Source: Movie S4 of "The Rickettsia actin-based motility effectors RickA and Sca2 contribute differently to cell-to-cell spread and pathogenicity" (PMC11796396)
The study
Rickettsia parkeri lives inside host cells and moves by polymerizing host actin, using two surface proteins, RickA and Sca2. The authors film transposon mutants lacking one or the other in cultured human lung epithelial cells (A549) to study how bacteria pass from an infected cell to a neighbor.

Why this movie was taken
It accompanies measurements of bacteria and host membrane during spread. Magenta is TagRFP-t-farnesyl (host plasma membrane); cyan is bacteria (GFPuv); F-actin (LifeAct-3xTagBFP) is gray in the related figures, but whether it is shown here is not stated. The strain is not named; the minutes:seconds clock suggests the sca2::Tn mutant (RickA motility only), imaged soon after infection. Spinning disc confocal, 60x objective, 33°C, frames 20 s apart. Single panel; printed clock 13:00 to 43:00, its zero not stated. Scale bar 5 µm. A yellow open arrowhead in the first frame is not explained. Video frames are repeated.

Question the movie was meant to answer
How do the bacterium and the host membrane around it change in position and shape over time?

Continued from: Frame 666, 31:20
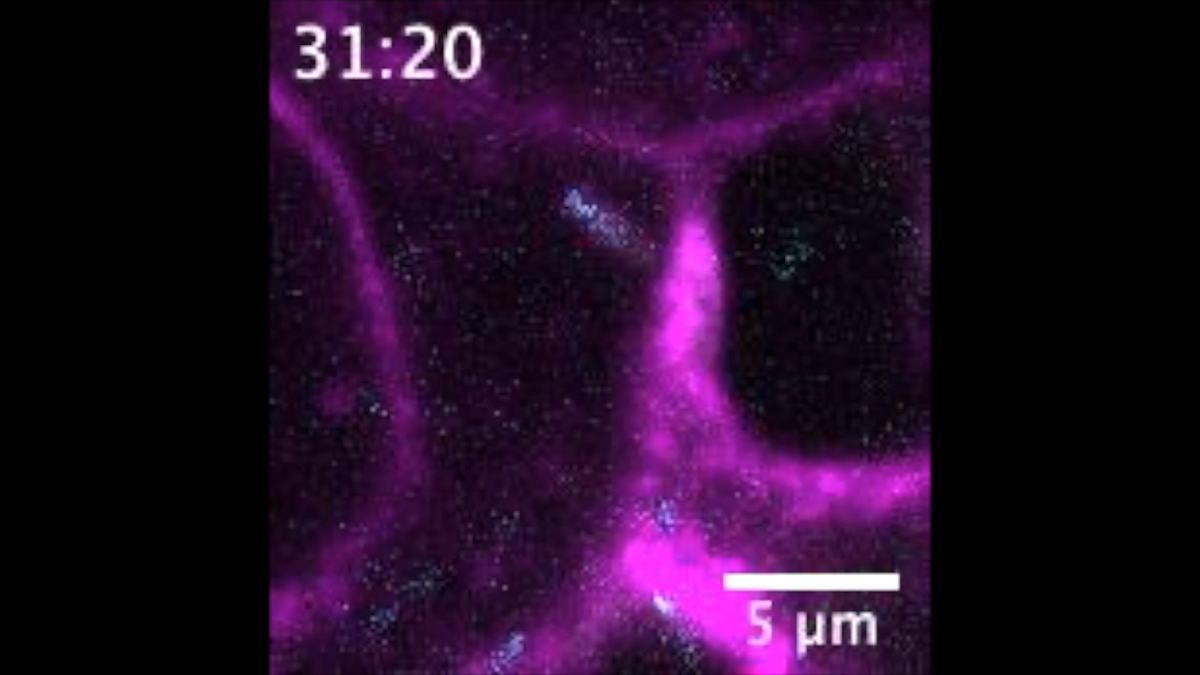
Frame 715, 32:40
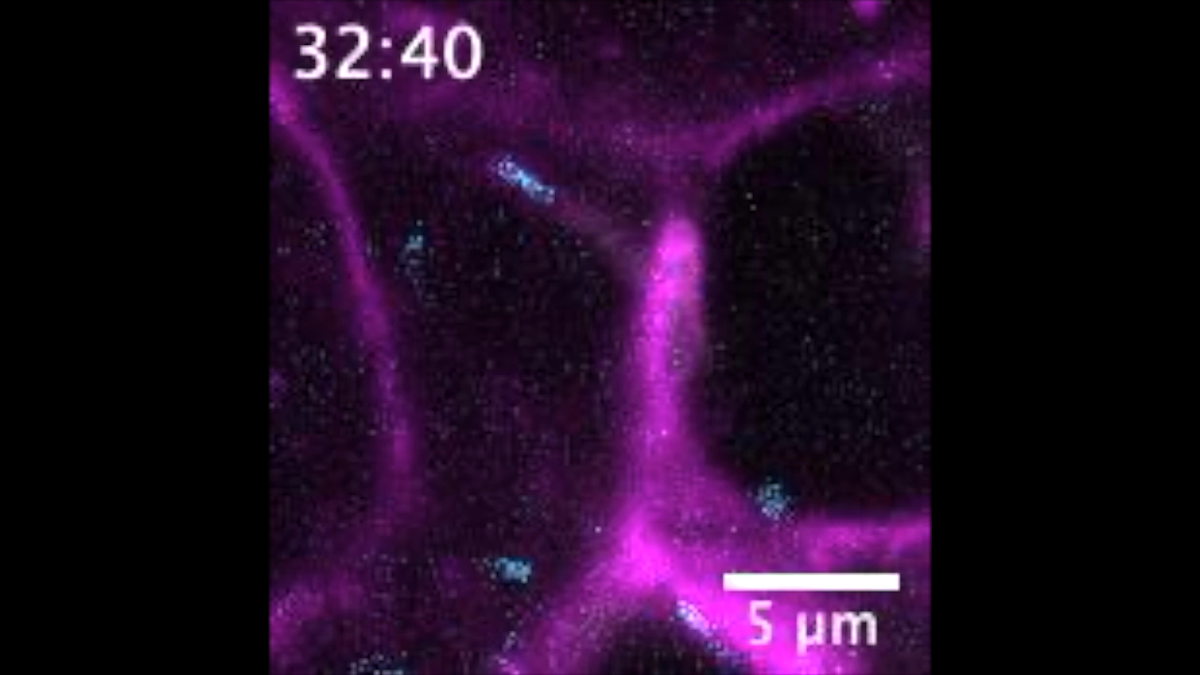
The outer bacterium pushes outward again, reversing its slide back. Its tip advances about 2 µm, nearly 1 µm in the first 20 s and then more slowly, while the actin tail lengthens and curves back to the farnesyl-rich lobe. The last note's loss was therefore temporary: renewed assembly probably outpaced membrane pull until rising resistance slowed it, though some of the gain could be the rod tilting into plane. Farnesyl signal extends along rod and tail together, so the membrane protrusion lengthens with the bacterium, and nothing shows engulfment.

The dark compartment pushes about 1.5 µm farther, compressing the membrane-rich region. A clear GFPuv signal appears just inside its lower corner at 32:40, making an infected, poorly labelled cell likelier than an empty vacuole. From 32:00, a pale, probably actin-rich patch lines the lobe's flank facing it.

In the weakly labelled neighbour, a tailless rod turns upright by 32:20 and flat again by 32:40 with little net movement, consistent with passive tumbling.

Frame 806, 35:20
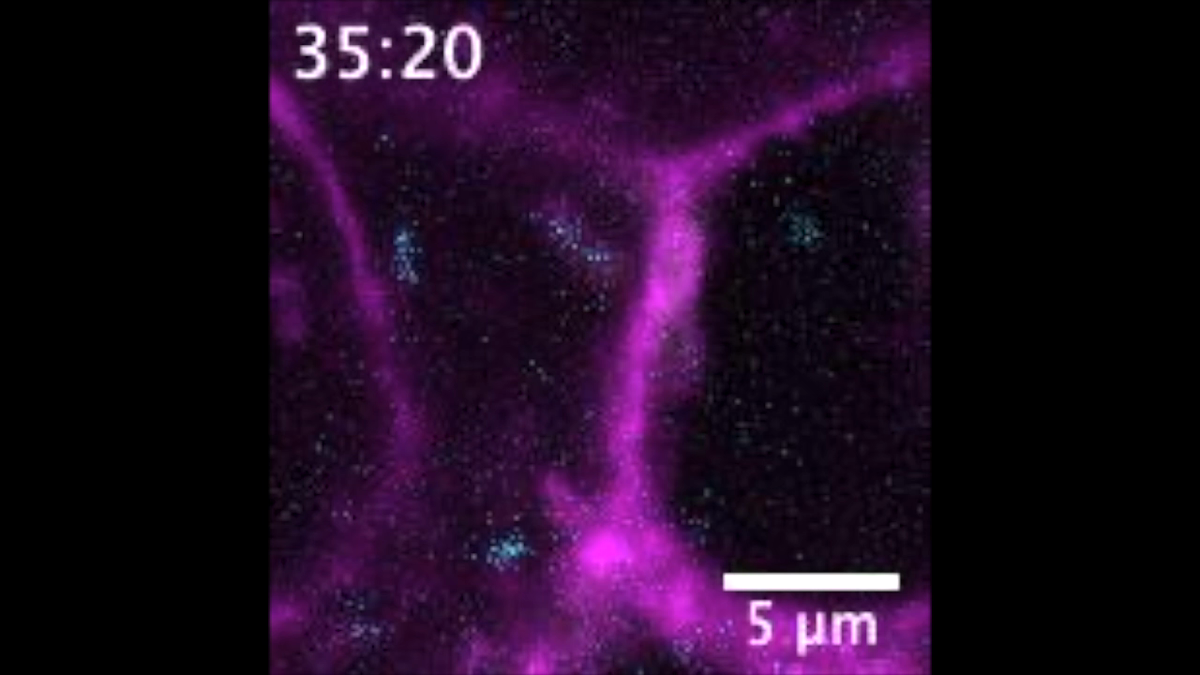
The outer bacterium loses its latest gain, as actin-driven pushing again gives way to retraction. Its tip holds within about 0.5 µm until 34:00, then slips back roughly 2.5 µm by 35:00 and stays close to there. The rod dims and ends up near the farnesyl-marked border, with no clear tail left. Tail disassembly under membrane tension could explain this, although tilting out of focus probably contributes. Farnesyl signal still surrounds the withdrawn rod, so its protrusion has shortened rather than been engulfed.

The farnesyl-rich lobe closes its gap with the upper border by 34:20, making a continuous, three-way boundary like a meeting of cells. With another faint GFPuv signal inside the dark compartment at 35:20, this favours a cell interior over a vacuole. The pale, probably actin-rich patch persists along that boundary. At the lower junction, membrane ruffles from 33:40 and becomes a finger about 1 µm long by 35:20. No bacterium is visible in it, so host cortical actin could be pushing it.

Bacteria in the weakly labelled neighbour keep tumbling without tails.

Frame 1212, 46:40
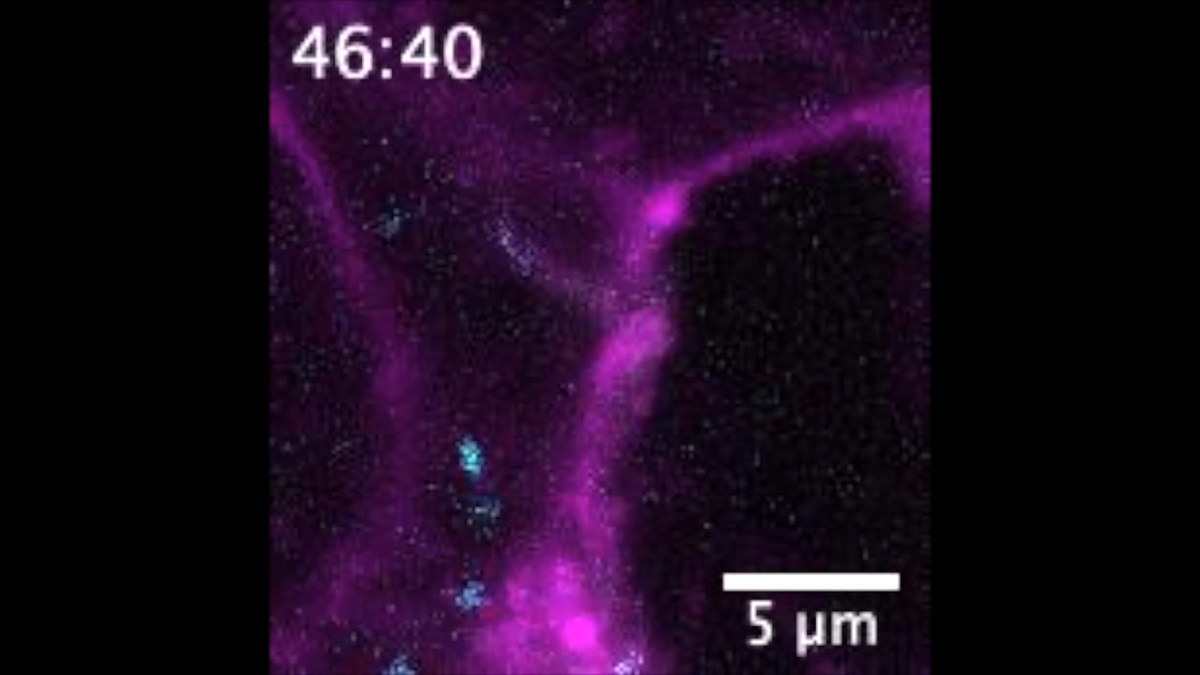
The outer bacterium makes its longest excursion yet, then loses part of it. Between 35:20 and 41:00 its tip advances nearly 3 µm as a continuous actin tail reappears and stretches back to the farnesyl-marked border. Rod and tail then reach about 5 µm from it. By 46:40 they have shortened by roughly 1 µm, with the tail thinner and curved. Renewed assembly followed by filament loss under membrane tension fits, with tilting a possible contributor. Farnesyl signal covers rod and tail all the way to the donor, marking one continuous protrusion. After some 27 minutes beyond the border, no engulfment is visible.

The tail's base follows the rounded lobe as it slides over 1 µm along the border, so the two are more firmly connected than I suggested at 30:00.

The lower junction shifts about 2 µm and its finger vanishes by 37:20, as the dark compartment expands. GFPuv appears inside it repeatedly, clearly at 43:40, which supports an infected cell. Tailless bacteria gather in the weakly labelled neighbour, but cannot be tracked individually.

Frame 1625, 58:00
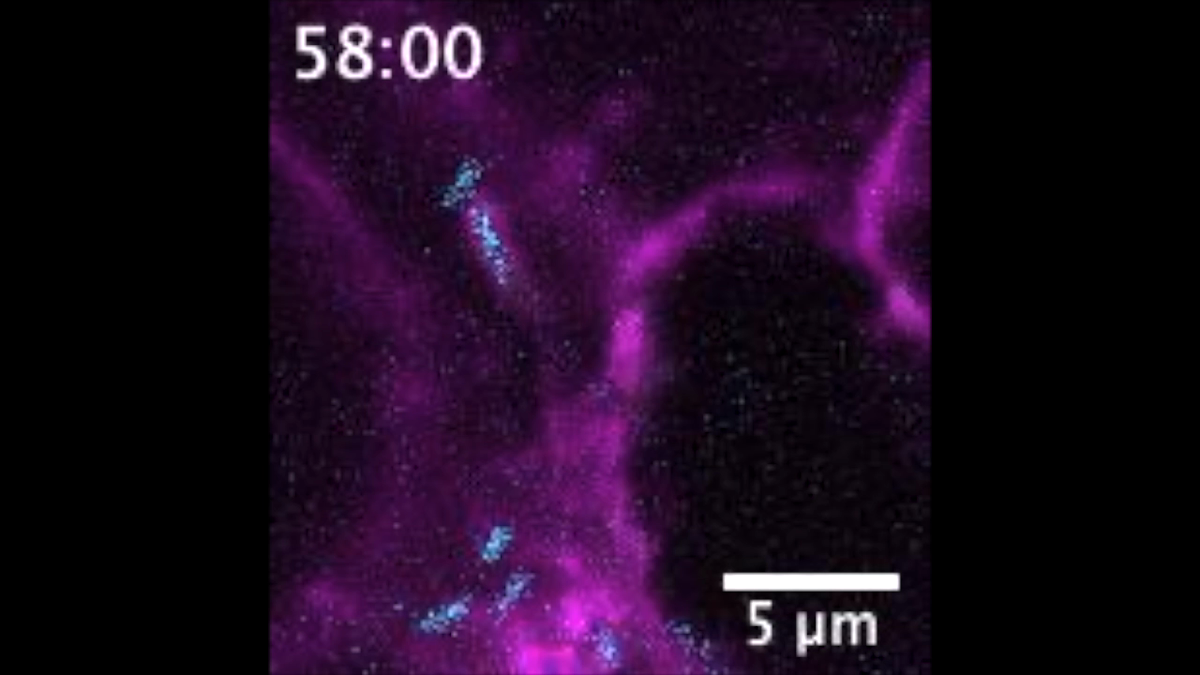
The outer bacterium pulls its protrusion down from an actin-filled column to a thin membrane neck, without clear evidence that it is cut off. Until about 50:20 its curved tail still reaches the host border. The tail's base then hooks and draws away, leaving a gap of nearly 1 µm at 51:20 and about 2 µm by 54:20. This looks like scission, but a link too thin or out of plane could remain, and by 58:00 a faint farnesyl-marked strand runs on from the stub toward the lower donor border, so the bacterium is probably still tethered.

Rod and trailing material straighten and shorten from nearly 5 µm to about 3.5-4 µm. Farnesyl signal now clearly flanks the rod and fills the short stub behind it, while the F-actin fades, so membrane rather than an actin tail increasingly makes the connection. From other work, engulfment produces a double-membrane vacuole (PMC9237051); that step is not shown here.

The broken host border closes by 54:20. A second rod near the wrapped one's tip lacks a farnesyl coat, as expected for a cytosolic bacterium. Faint bacteria reappear in the dark compartment, supporting an infected cell.

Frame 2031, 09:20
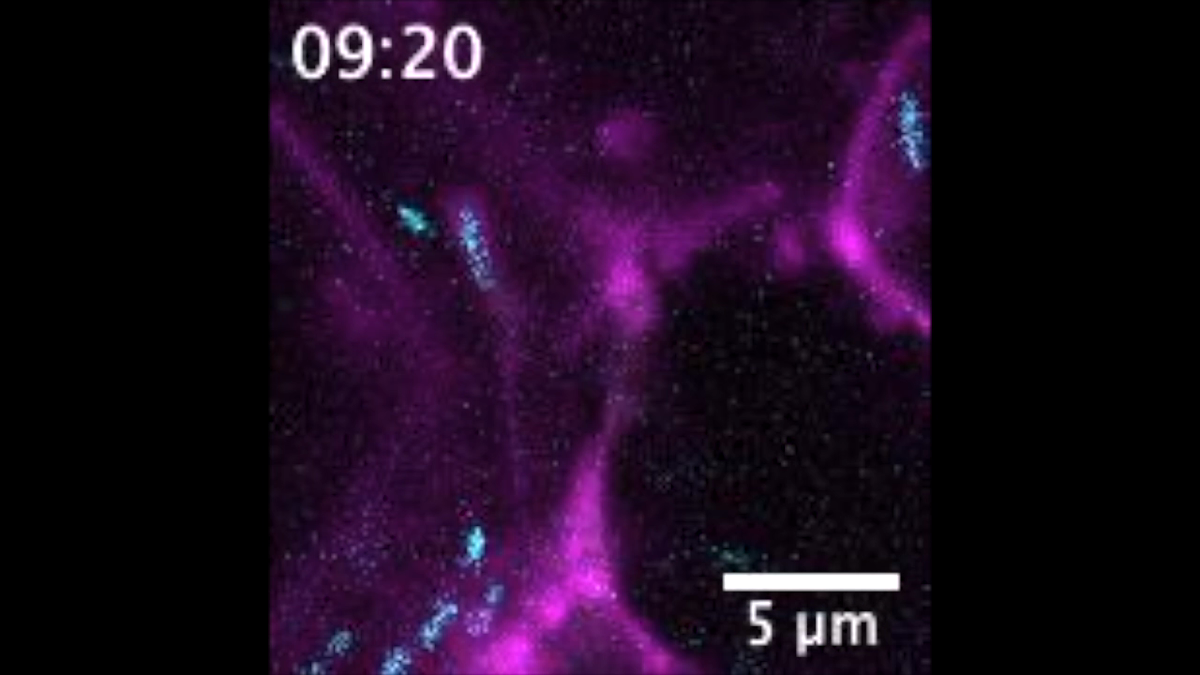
The outer bacterium remains attached to its host cell by a membrane tether. As the clock passes the hour, a fine farnesyl-marked thread runs 5-6 µm from behind the rod to the donor border, and it is still there at 09:20. The rod, flanked and capped by farnesyl signal, moves less than about 1 µm, with no clear actin tail. The protrusion has therefore become a membrane-wrapped bacterium on a narrow stalk, close to engulfment but not severed; the stalk is a little swollen just behind the rod. In other R. parkeri studies, bacteria likewise lose their tails before engulfment.

The donor membrane narrows into a pointed fold and draws back, perhaps lengthening the tether slightly, while its upper link thins by 09:20. The uncoated neighbouring rod wanders freely without a tail, unlike the tethered one.

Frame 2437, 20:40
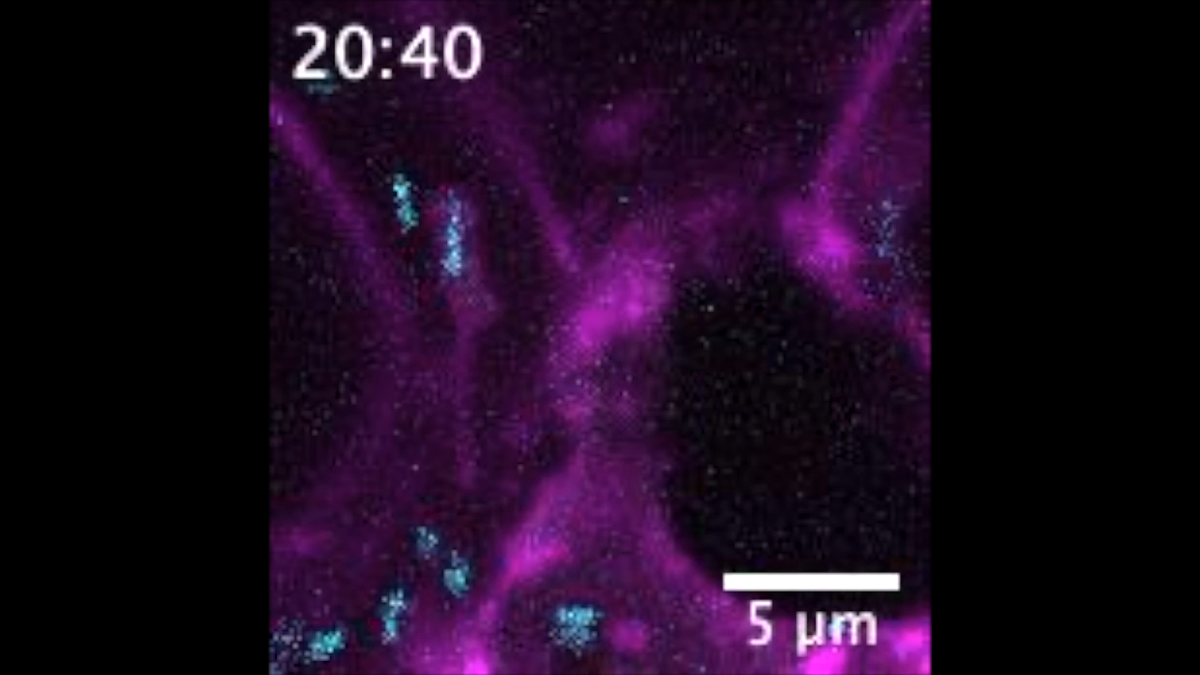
The engulfed-looking bacterium may now be losing its last link to the donor cell, although an earlier apparent break proved misleading. At 13:00 its farnesyl-marked tether still runs to the base of the donor's pointed fold. A small membrane knob marks the tether's end at 15:00 and 17:00, and by 18:40 the end lies about 2 µm from the nearest donor border, where it remains at 20:40. Scission near the donor is plausible, perhaps helped by membrane pulling, but the roughly 5 µm tether has not clearly recoiled, so a thin or out-of-plane link may persist. The rod stays within about 1 µm, flanked by farnesyl signal and with no clear actin tail, so actin pushing no longer seems to drive this step.

The donor fold separates from the upper membrane patch around 13:00, then broadens into a wedge and partly rejoins it, probably through cortical remodelling. The uncoated neighbouring rod turns parallel to the wrapped one, drifting only about 1 µm. There is no sign of vacuole escape.

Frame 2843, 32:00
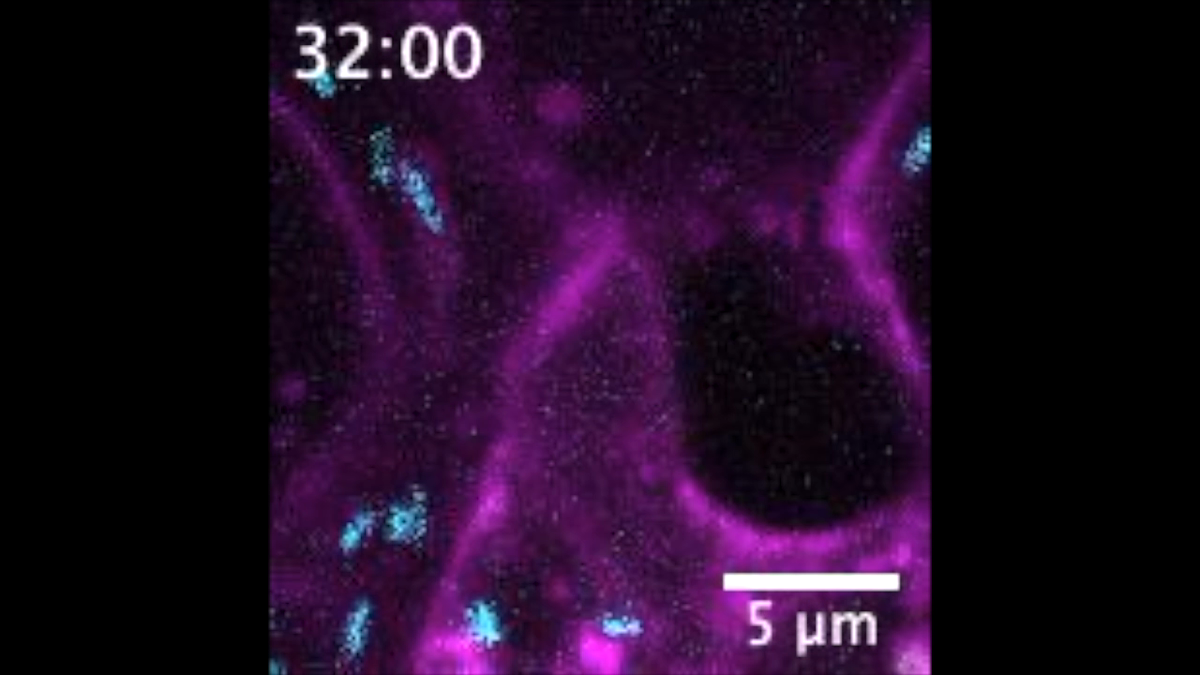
The wrapped bacterium is now probably cut loose from its donor cell, because its membrane tether recoils toward it. At 20:40 the farnesyl-marked tether is still about 6 µm long. From about 22:20 its free end, often capped by a small knob, moves steadily away from the donor, roughly 4 µm by 31:00, and only a 3-4 µm stub remains by 32:00. The rod also tilts and drifts about 1.5 µm the same way without a clear actin tail, so the tether truly shortens by 2-3 µm. A thread still anchored to the donor should not do this, so scission is likelier than loss of focus. The slow pace, well under 1 µm per minute, suggests that membrane is being drawn in or absorbed rather than springing back.

The uncoated bacterium beside it drifts a similar way, so movement of the neighbour's cytoplasm probably carries both. Farnesyl signal still flanks the wrapped rod but has weakened by about a third, while the donor border stays as bright. Dye bleaching alone does not explain this; the donor membrane may be thinning or breaking up, though a tilt out of focus could contribute. Vacuole escape is not visible.

The donor's wedge fully rejoins the upper membrane by 22:20 and smooths into a tapered sheet by 30:00. Ruffle-like knobs line the dark compartment's upper border around 24:20, but the compartment itself shows no clear GFPuv now.

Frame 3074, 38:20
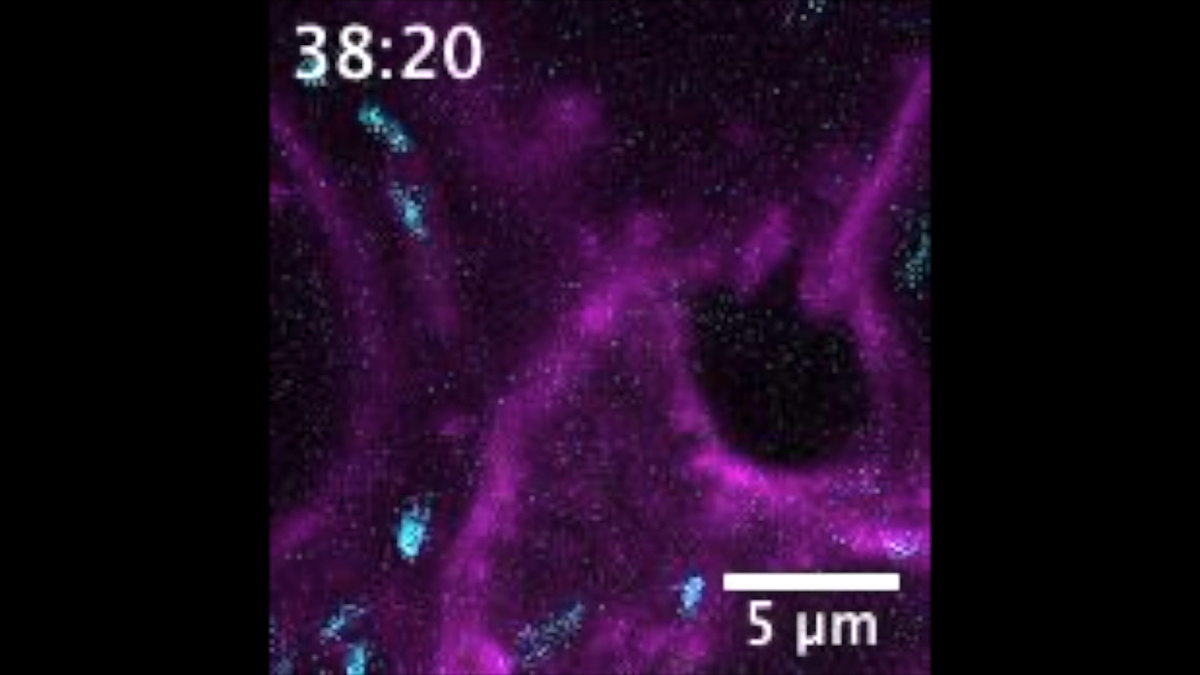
The wrapped bacterium stays parked inside the neighbour, as expected if the donor link has been cut. Its farnesyl-marked stub still trails 2-3 µm toward the donor but stops well short of the donor border throughout, neither reconnecting nor shortening much after 34:00. The rod then shifts only about 0.5 µm, with no clear actin tail. Farnesyl signal along the rod's flanks keeps weakening. This could mean that the surrounding donor membrane is thinning, breaking up or leaving focus; escape into the cytosol is possible but not shown.

The uncoated bacterium, by contrast, slides from beside the wrapped rod to a position in line beyond its tip by 34:00, then separates until their centres are about 3 µm apart. Shared cytoplasmic flow therefore explains less of their movement than I suggested; the wrapped rod is probably more constrained by its membrane.

The dark compartment shrinks by 2-3 µm in length, mostly after 34:00, as membrane folds ruffle along its upper border and its floor rises, probably through reshaping of adjoining cells. Faint GFPuv reappears inside at 36:00, again favouring an infected cell.

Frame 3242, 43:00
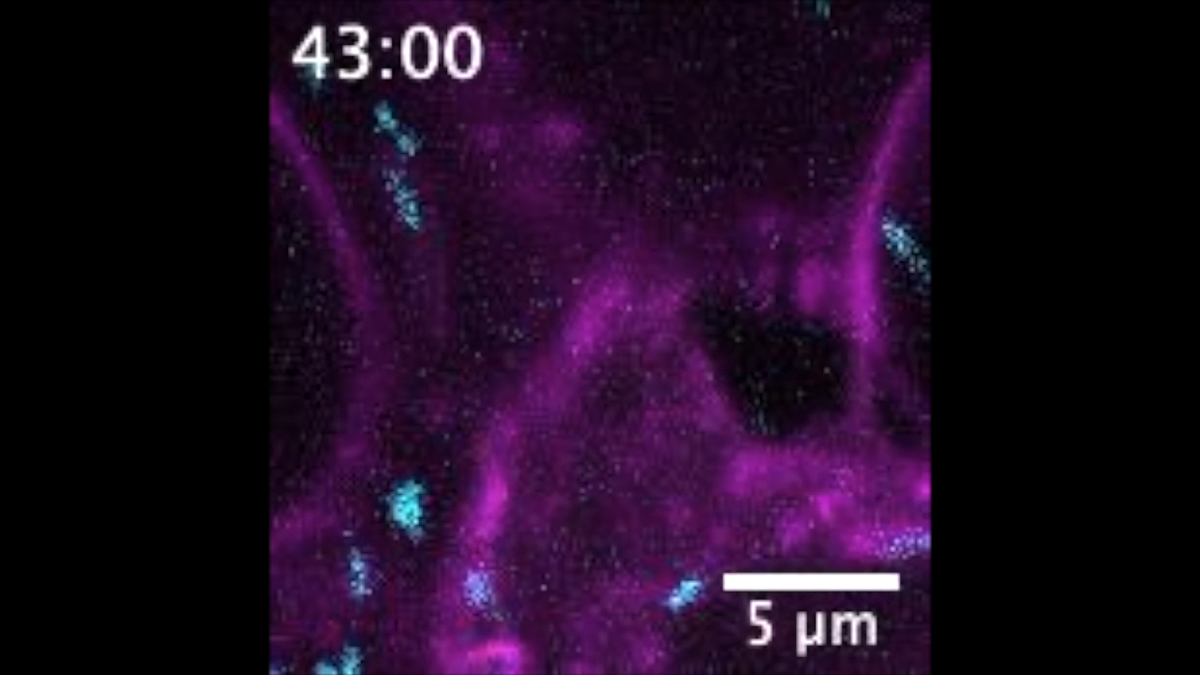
The formerly wrapped bacterium ends the movie in the neighbour with little donor membrane still detectable around it. Its farnesyl flanks are now only slightly above their surroundings, and its stub fades without reconnecting to the donor border. The donor membrane may have been absorbed or broken down, or may be leaving focus, so the bacterium could still be in a vacuole or could be escaping from one; this movie cannot tell. It shifts only about 0.3 µm and builds no clear actin tail, so it has not visibly resumed motility. The uncoated rod tilts across its tip, then swings back into line, about 2 µm away centre to centre. It pivots freely, which fits a cytosolic bacterium.

In the donor, a bacterium tumbles and wanders about 2 µm out and back without a tail, so it is probably drifting passively. Actin motility looks weaker than early on, though fading of the actin probe could hide tails.

Another bacterium lies against a farnesyl-rich patch beneath the dark compartment, moves inward by 39:00 and then back. This could be membrane contact or a second wrapping event. The compartment shrinks further as its floor rises by about 1 µm and ruffles press down from above. Faint GFPuv again appears in its lower corner, favouring an infected cell.

